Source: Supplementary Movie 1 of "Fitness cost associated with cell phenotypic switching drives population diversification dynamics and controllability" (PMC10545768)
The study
The authors follow how genetically identical cell populations (bacteria and yeast) split into different phenotypes over time, using GFP reporters, automated flow cytometry in continuous cultures, and microfluidic single-cell cultivation, which lets them follow the same cells over time.

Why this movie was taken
It is one of the constant-environment microfluidic experiments. Budding yeast (S. cerevisiae, CEN.PK 113-7D background) carry a chromosomal Pglc3::eGFP reporter; glc3 is involved in glycogen accumulation, and its promoter is used as a general stress response reporter. Green reports the activity of this promoter; grey appears to be phase contrast. Cells sit in a shallow chamber (80 × 80 µm, 850 nm high) perfused constantly with defined medium containing 0.1 mM glucose, at 30 °C, imaged with a 100× objective. Single panel, 25 frames. In these experiments GFP was imaged every hour, but the interval and start time of this movie are not stated, and no clock or scale bar is visible in the first and last frames.

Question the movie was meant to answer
How do growth and reporter fluorescence of individual yeast cells behave over time at a constant 0.1 mM glucose?

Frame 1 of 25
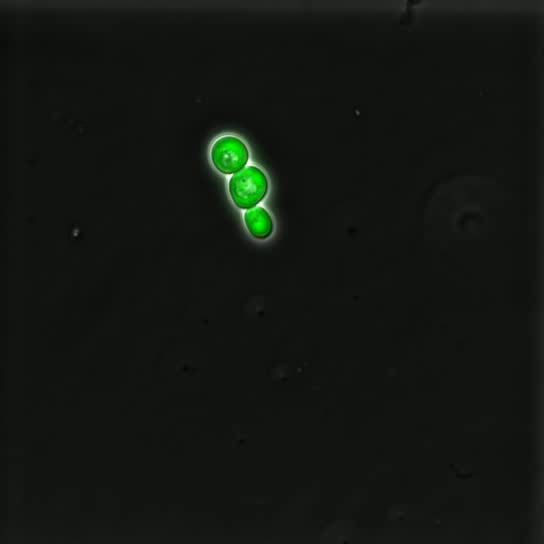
These budding yeast are genetically identical cells balancing growth against stress protection under a constant, very scarce glucose supply. Each divides by growing a bud that becomes a smaller daughter. From other work, ample glucose keeps PKA signalling high and represses stress genes; when glucose is scarce, PKA activity falls, Snf1 becomes active, and Msn2/4 can switch on genes such as GLC3, which encodes the glycogen-branching enzyme. Here that promoter drives eGFP, so brightness reports accumulated promoter output. eGFP is generally long-lived, so a cell's level reflects synthesis set against dilution by growth, and it lags behind changes in promoter activity. Because perfusion holds 0.1 mM glucose steady, the experiment asks whether cells keep growing, stay induced, or diverge from one another.

The founding group is already in a reporter-on state: all three cells carry eGFP throughout their interiors, with no dark cell among them. Two are large and rounded, while the smaller, ovoid cell at the end of the chain is probably a bud or recent daughter of the middle one, so division was under way or recently finished. It is as bright as its neighbours, probably because it inherited eGFP through shared cytoplasm, although its own expression could contribute. The granular centres of the larger cells may be vacuoles or storage bodies. One frame cannot tell whether the promoter is firing now or the eGFP was made before loading.

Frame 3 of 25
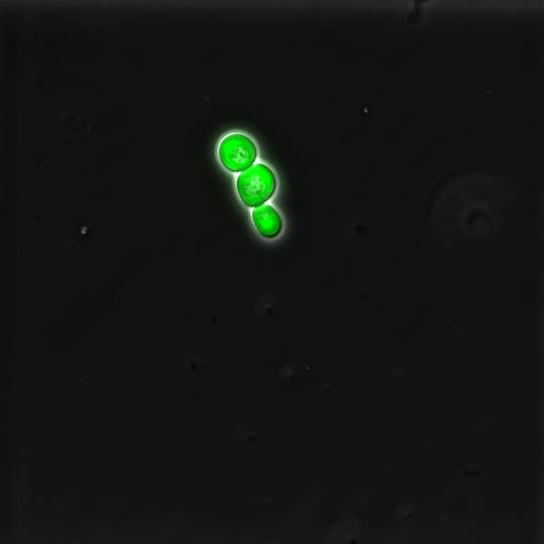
The cells hold their reporter without adding much biomass, and a real gain in eGFP cannot yet be claimed. In the middle frame of this interval all three are as bright as at the start; in the latest one all three are brighter at once, by about 13 to 23%. No new bud has emerged and the two large cells have enlarged by at most a few percent. Faster output from Pglc3, or maturation of eGFP made before loading, could brighten cells that are not growing, but a step of similar size in every cell within one frame is also what a change in exposure or focus would give. So this rise does not yet show that the promoter is firing, nor that the eGFP is only carried over.

The lack of budding fits cells held before Start in G1: from other work, low PKA and TORC1 activity slows the G1 cyclin and size build-up needed to commit to division. Whether the end cell has fully separated from its probable mother is still unclear. The granules in the two larger cells have rearranged, so their interiors remain mobile, which argues against a rigid, dormant cytoplasm. The reporter shows no clear divergence among the three cells.

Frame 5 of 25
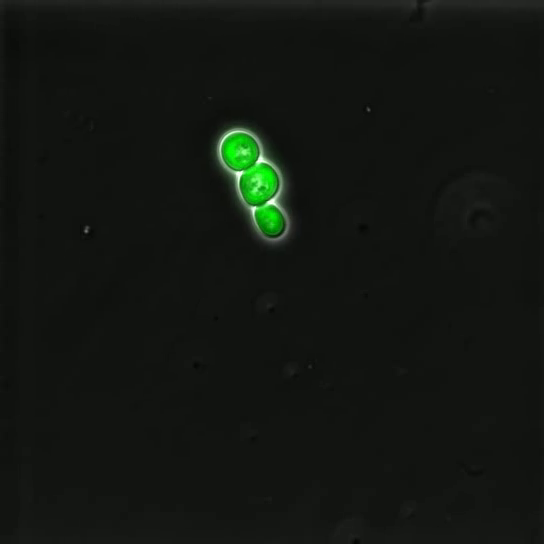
The cells keep their reporter but do not accumulate it, and they remain nearly stalled in growth. The brightening of the previous interval did not last: all three cells dropped by 10 to 17% together in a single frame, then changed little. Stable eGFP cannot be lost that fast from cells that are neither growing nor dividing, so most of that flash was probably an imaging change and not a burst of Pglc3 output. Apart from it, the two large cells are about a tenth brighter than at the start, and the small end cell is slightly dimmer. The end cell may be marginally wider, so slight dilution could contribute, as could bleaching. None of this shows that Pglc3 has switched off.

No cell has budded, which still fits a prolonged G1 under scarce glucose. Inside the two larger cells, the granules keep moving and now form coarser dark bodies, clearest in the middle cell. These are probably vacuolar contents or lipid or other storage bodies being repositioned, and phase contrast alone cannot identify them. Their movement indicates a fluid interior but not necessarily active metabolism.

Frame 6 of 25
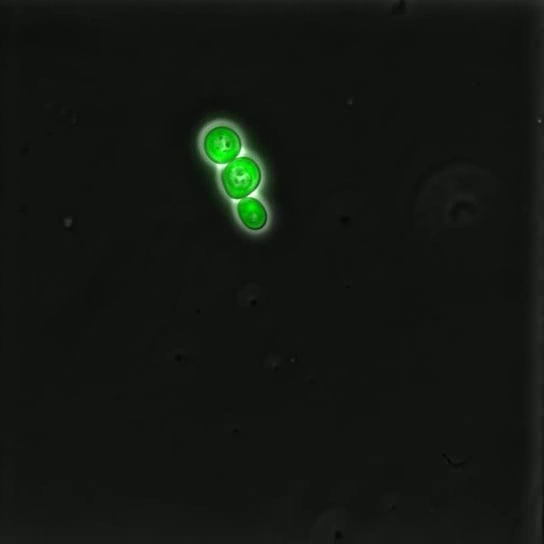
The cells remain in the same reporter-on, non-dividing state: none has budded, none has measurably enlarged, and all three still carry strong eGFP. The signal is slightly lower in all three, but the focal plane has shifted (the halos are broader and the outlines sharper), so this dip says little about Pglc3 activity. With almost no growth to dilute it, stable eGFP would stay high even if transcription had slowed, so a plateau cannot separate continued slow synthesis from simple retention.

The middle cell now shows a rounded boundary around its granular centre, which makes a large vacuole holding dark bodies more likely there. Large vacuoles are common in nutrient-limited yeast, where they recycle cell material, though no recycling is visible here. In the rounded cell at the other end of the chain from the small one, a compact dark body now stands out; movement or the new focal plane could explain it. The cells show no clear divergence in reporter level or growth.

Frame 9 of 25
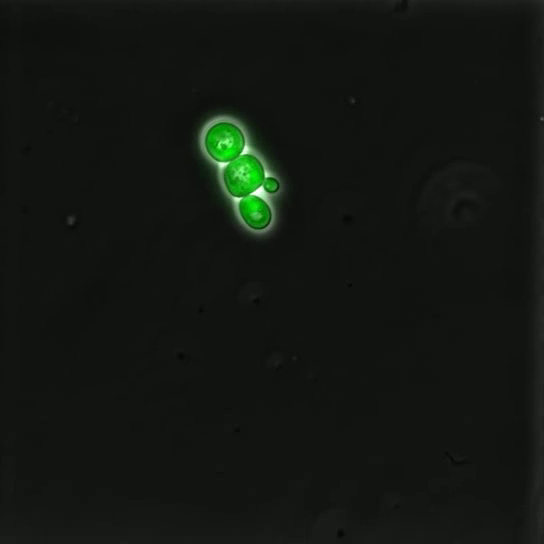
The middle cell has passed Start and begun dividing while still strongly reporter-positive, so high Pglc3 output does not rule out proliferation here. After a long unbudded phase, a tiny bud emerged on its flank near the small end cell and enlarged several-fold in volume by the next frame. This growth probably reflects Cdc42-polarised actin delivering secretory vesicles to the bud. The bud already carries eGFP, most likely from the mother's cytoplasm; its dimmer signal fits its thinness and need not mean lower expression.

The new bud also implies that the end cell, if it is this mother's daughter, had already completed cytokinesis. Growth is picking up in the cells that have not budded: the outer and end cells each gained more than a tenth in projected area over three frames, after changing little before, and the end cell now shows a rounded, probably vacuolar, compartment. They are therefore more likely to be building size toward Start than to be arrested. Only the middle cell has budded, a first divergence in cell-cycle timing, while reporter levels remain similar.

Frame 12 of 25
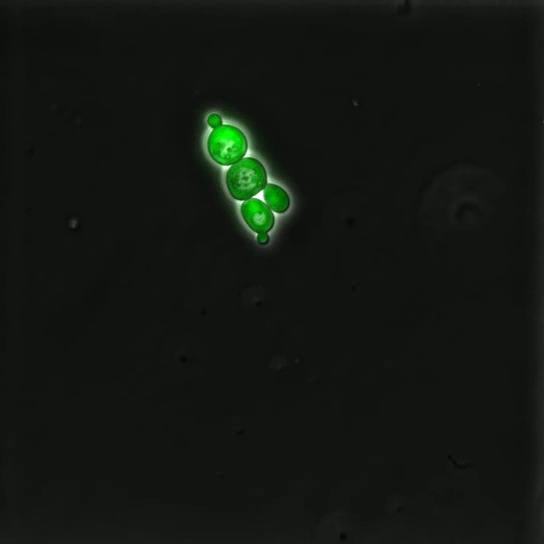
All three founders have now committed to division, so constant 0.1 mM glucose delays Start without blocking it. The outer and end cells each formed a pointed tip, then a small round bud one frame later, as expected when Cdc42 focuses wall growth on one site. They budded together although the end cell is smaller, so absolute size alone does not set Start. The end cell budded at the pole away from its probable mother. Haploids usually bud next to the birth site, and distal budding belongs to filamentous growth, which some haploid strains begin when glucose runs out [PMC4671653]; one cell whose birth end is only inferred cannot establish that here.

Reporter levels are also diverging. The middle cell dimmed by about 30% as its first bud swelled into a large ovoid of similar brightness, while the summed eGFP of mother and bud changed little. That is what sharing eGFP into new volume faster than Pglc3 replaces it would give, though reduced promoter activity is possible. The outer and end cells brightened until the pointed-tip stage, so their expression then probably outpaced dilution, and both dipped as the buds appeared, when the whole group dimmed together. The outer cell, level with the middle cell at the start of this interval, ends about 1.6 times as bright. The opposite trends before the shared dip argue against a simple exposure change.

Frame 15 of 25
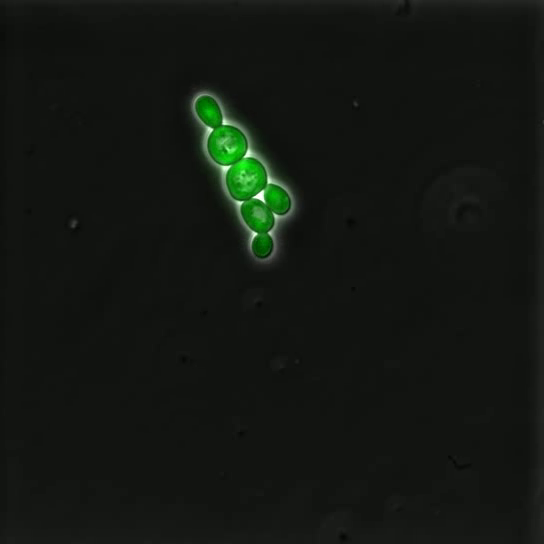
The outer and end cells are now putting their growth into buds, and both mothers' eGFP falls as they do so. The mothers barely enlarge while their buds gain several-fold in volume. The outer cell's bud expands fast, then slows as an ovoid close in size to the middle cell's first daughter; the smaller end cell fills its bud more slowly. In other slow-growing yeast, stored glycogen and trehalose are broken down around Start to fuel division, which could explain quick budding after so long a wait, but this reporter cannot show it.

The middle cell does the opposite: its daughter has nearly stopped growing, and both brighten in the latest frame. Probably Pglc3 output accumulates again once bud growth stops diluting it, though one frame of recovery is thin evidence. The outer cell's expression therefore outpaced dilution only briefly, and the earlier divergence may partly reflect different cell-cycle phases rather than lasting phenotypes. Whether the middle pair has separated is unclear.

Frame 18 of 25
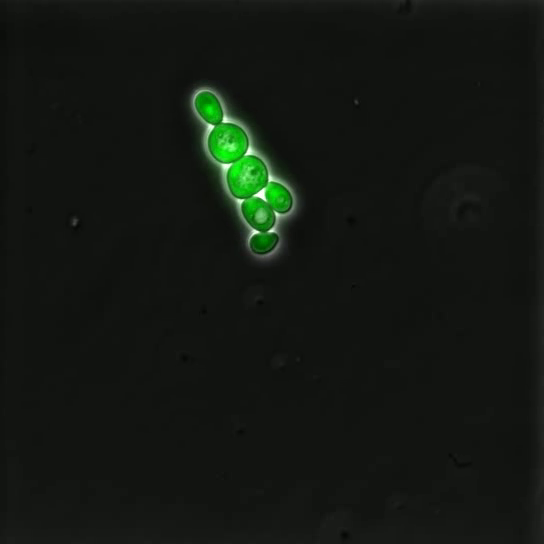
The end cell and its bud have apparently completed division. The daughter grew only slightly, then within a single frame swung from lying in line with its mother to lying crosswise, its tapered former neck end now off to the side. A bud still joined at the neck could hardly pivot like this, so the septum has probably been digested. In other work, daughter-specific Ace2 drives this by switching on chitinase and glucanases. A new bud is a less likely reading of the tapered corner in so young a cell.

No cell has rebudded, so the cells that have separated are probably in G1 again; how long it will last cannot be told yet. The end cell's vacuole has consolidated into one clear round compartment, and a smaller one appears in the middle cell's daughter.

Every cell ends brighter, but almost all of that rise comes in the last frame and is shared by the whole group, about 14 to 29%, including the end cell and its daughter. It is therefore at least partly an imaging change. Before it, the middle cell and its daughter had only held or edged up, and the outer cell had not recovered, so renewed accumulation after bud growth is suggested rather than shown. The end cell and its daughter remain the dimmest.

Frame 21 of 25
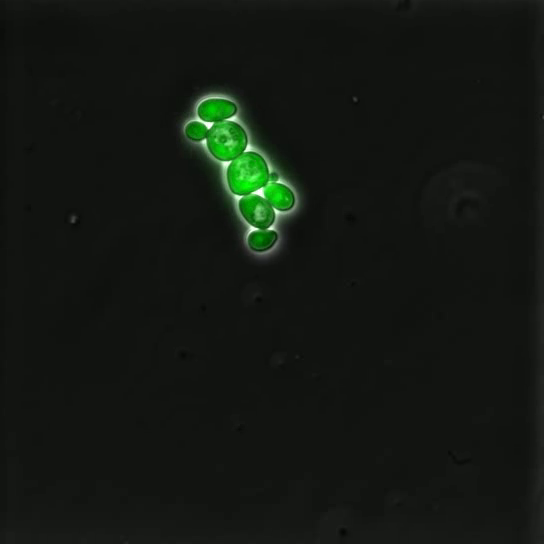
The two large mothers have entered a second division cycle, while the smaller end cell and all three daughters remain unbudded. The outer cell's daughter first swung from end-on to crosswise, so this pair has probably separated. In the same frame its mother raised a pointed tip, which became a round bud and then enlarged several-fold. The middle cell started its second bud only in the latest frame, although it had budded first last time. The outer cell therefore rebudded after roughly eight frames against about thirteen.

Both new buds lie beside the previous daughter, as expected of axial budding in haploids, where septin-linked landmarks direct Cdc42 next to the last division site. The daughters' delay fits their smaller size and, from other work, Ace2- and Ash1-dependent restraint of CLN3 [PMC2756959].

The outer cell brightens to a peak at the pointed-tip stage and dims again as its bud fills, ending dimmer than its own unbudded daughter, while the middle cell, barely budded, stays bright. This repetition strengthens the dilution explanation, though reduced Pglc3 activity around budding remains possible.

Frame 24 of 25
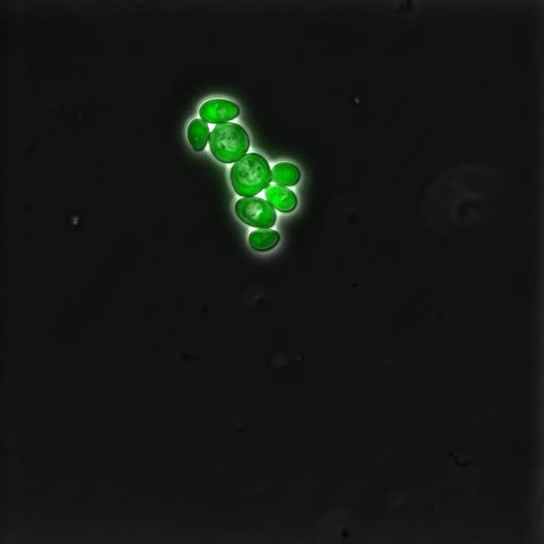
Both large mothers have now filled their second buds, and eGFP again falls in the mother that is growing one. The middle cell's tiny bud swelled to a large ovoid within two frames, then nearly stopped, and its mother has not yet recovered. Every cell older than the newest bud flashed brighter or held in the first of these frames and fell back by about a fifth in the next, so raw dimming partly reflects imaging; the fair comparison is with its unbudded first daughter. The middle mother went from equal to that daughter to about 0.7 of it, while the summed eGFP of mother and new bud stayed nearly constant. Sharing eGFP into new volume faster than Pglc3 replaces it is therefore enough to explain the fall, although lower promoter activity around budding could add to it.

The outer cell's second daughter enlarged for two frames, then swung crosswise with its tapered former neck pointing away, so this pair has probably separated, only about four to five frames after the tip and bud appeared. The end cell also turned between its neighbours, probably pushed, which fits a cell no longer tethered, and it has enlarged by roughly a tenth. It and all three first-generation daughters remain unbudded, consistent with longer G1 in smaller cells. Every cell remains reporter-positive, so these differences are graded; the movie shows no split into on and off states.

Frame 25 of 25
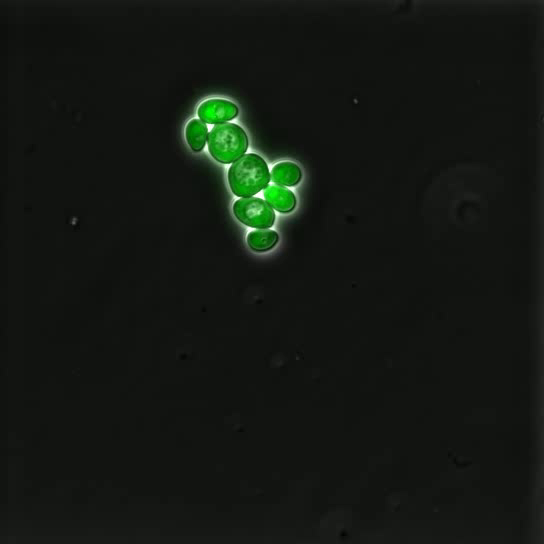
The cells end the movie without a new division: no new bud appears, the middle cell's second bud grows at most slightly, and that mother has not regained its eGFP. Granules shift again inside the two large mothers, and a small round body appears in the end cell's daughter, perhaps a small vacuole or storage granule, though a slight focus change could reveal either.

The final pattern limits my dilution explanation. The first daughters of the outer and middle cells, unbudded since birth, are the brightest, as expected if Pglc3 output accumulates when no bud is drawing on it. The end cell has also gone many frames without budding, yet its cytoplasm is no brighter than that of the two mothers that have just filled buds; its large vacuole excludes eGFP and it has kept enlarging, so its own growth dilutes the reporter. Its daughter is harder to explain: it has enlarged no faster than the outer cell's bright first daughter, yet it is the dimmest cell, about half as bright as either of the other two. Lower inherited eGFP, smaller thickness or weaker promoter activity in this branch could each contribute.

Three cells have become eight bodies, counting the possibly attached bud, and their combined projected area has about doubled. Constant 0.1 mM glucose here supports slow, asynchronous growth with sustained, graded Pglc3 reporter, though so few cells cannot show whether these differences persist.

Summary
These budding yeast keep dividing slowly on scarce glucose while holding a stress-response promoter active. From other work, low glucose lowers PKA activity and frees Msn2/4 to induce genes such as GLC3. Stable eGFP then reports synthesis minus dilution. The frame interval is not stated, but in the companion movie with a 3.8 h glucose cycle the signal repeats every 3.8 frames, so frames there are hourly; if this movie was taken the same way, it covers about 24 h.

All three founders were already reporter-positive in frame 1, then grew little and did not bud through about frame 7, probably in prolonged G1. The middle cell budded first, just before frame 9. The outer and end cells budded together by frame 12. The mothers barely enlarged while their buds filled quickly, and their eGFP fell, most likely because it was shared into new volume faster than it was replaced. The outer and middle cells were bright again by frames 19 to 20. They rebudded by about frames 20 and 21 and dimmed again by frame 23, below their own first daughters. First-generation daughters never budded. By frame 25 there were eight bodies, all reporter-positive but unequal.

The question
The movie answers this largely for these few cells. At constant 0.1 mM glucose, growth is slow, intermittent and asynchronous: little happens through frame 6, the founders bud by frame 12, and only the two large mothers rebud by frame 21. Combined projected area doubles over the movie, in about 20 frames, or roughly 20 h if hourly. Every cell stays reporter-positive throughout, so stress reporter output and proliferation coexist; in the companion movie at 1 mM glucose most cells are dark. Summed eGFP rises by about two thirds, so Pglc3 is probably still producing and the signal is not merely carried over. Levels vary gradedly. Because the whole group brightens or dims by up to about a fifth between single frames (3, 8, 18, 22, 23), probably from imaging, only differences between cells or lasting trends count: relative to the end cell, the middle mother falls to 0.8 (frame 12), climbs to 1.6 (frames 19 to 20) and returns to 1.0 (frame 25). The movie cannot show population-wide heterogeneity, because only three founders are followed and their history is unknown.

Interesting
First, the reporter cycles with budding: the middle mother dims, recovers and dims again. Summed eGFP in mother plus bud stays nearly constant as the bud fills (frames 20 to 25), so sharing is enough to explain the fall, but Pglc3 could also be cell-cycle regulated. I am moderately confident. A constitutive red protein in the same cells, or destabilised GFP, would separate the two.

Second, the end cell's daughter stays the dimmest through frame 25 despite many frames without budding, at about half the level of the other two first daughters. This could mean inherited differences in eGFP or promoter activity, or simply thickness. The end cell itself is no dimmer in its cytoplasm than the budding mothers, and it kept enlarging. Confidence is low, with one branch. Following many lineages and correlating volume-corrected sister levels would test it.

Third, buds fill quickly after long waits; the middle cell's second bud went from barely visible to nearly full size within about two frames (21 to 23). Cells may save carbon in G1 and spend it on budding; in other work the cell-cycle kinase CDK phosphorylates the trehalase Nth1 [PMC7806596]. The burst itself is clear, but the mechanism is a guess. Glycogen- and trehalose-deficient mutants should wait longer or fill buds more slowly.

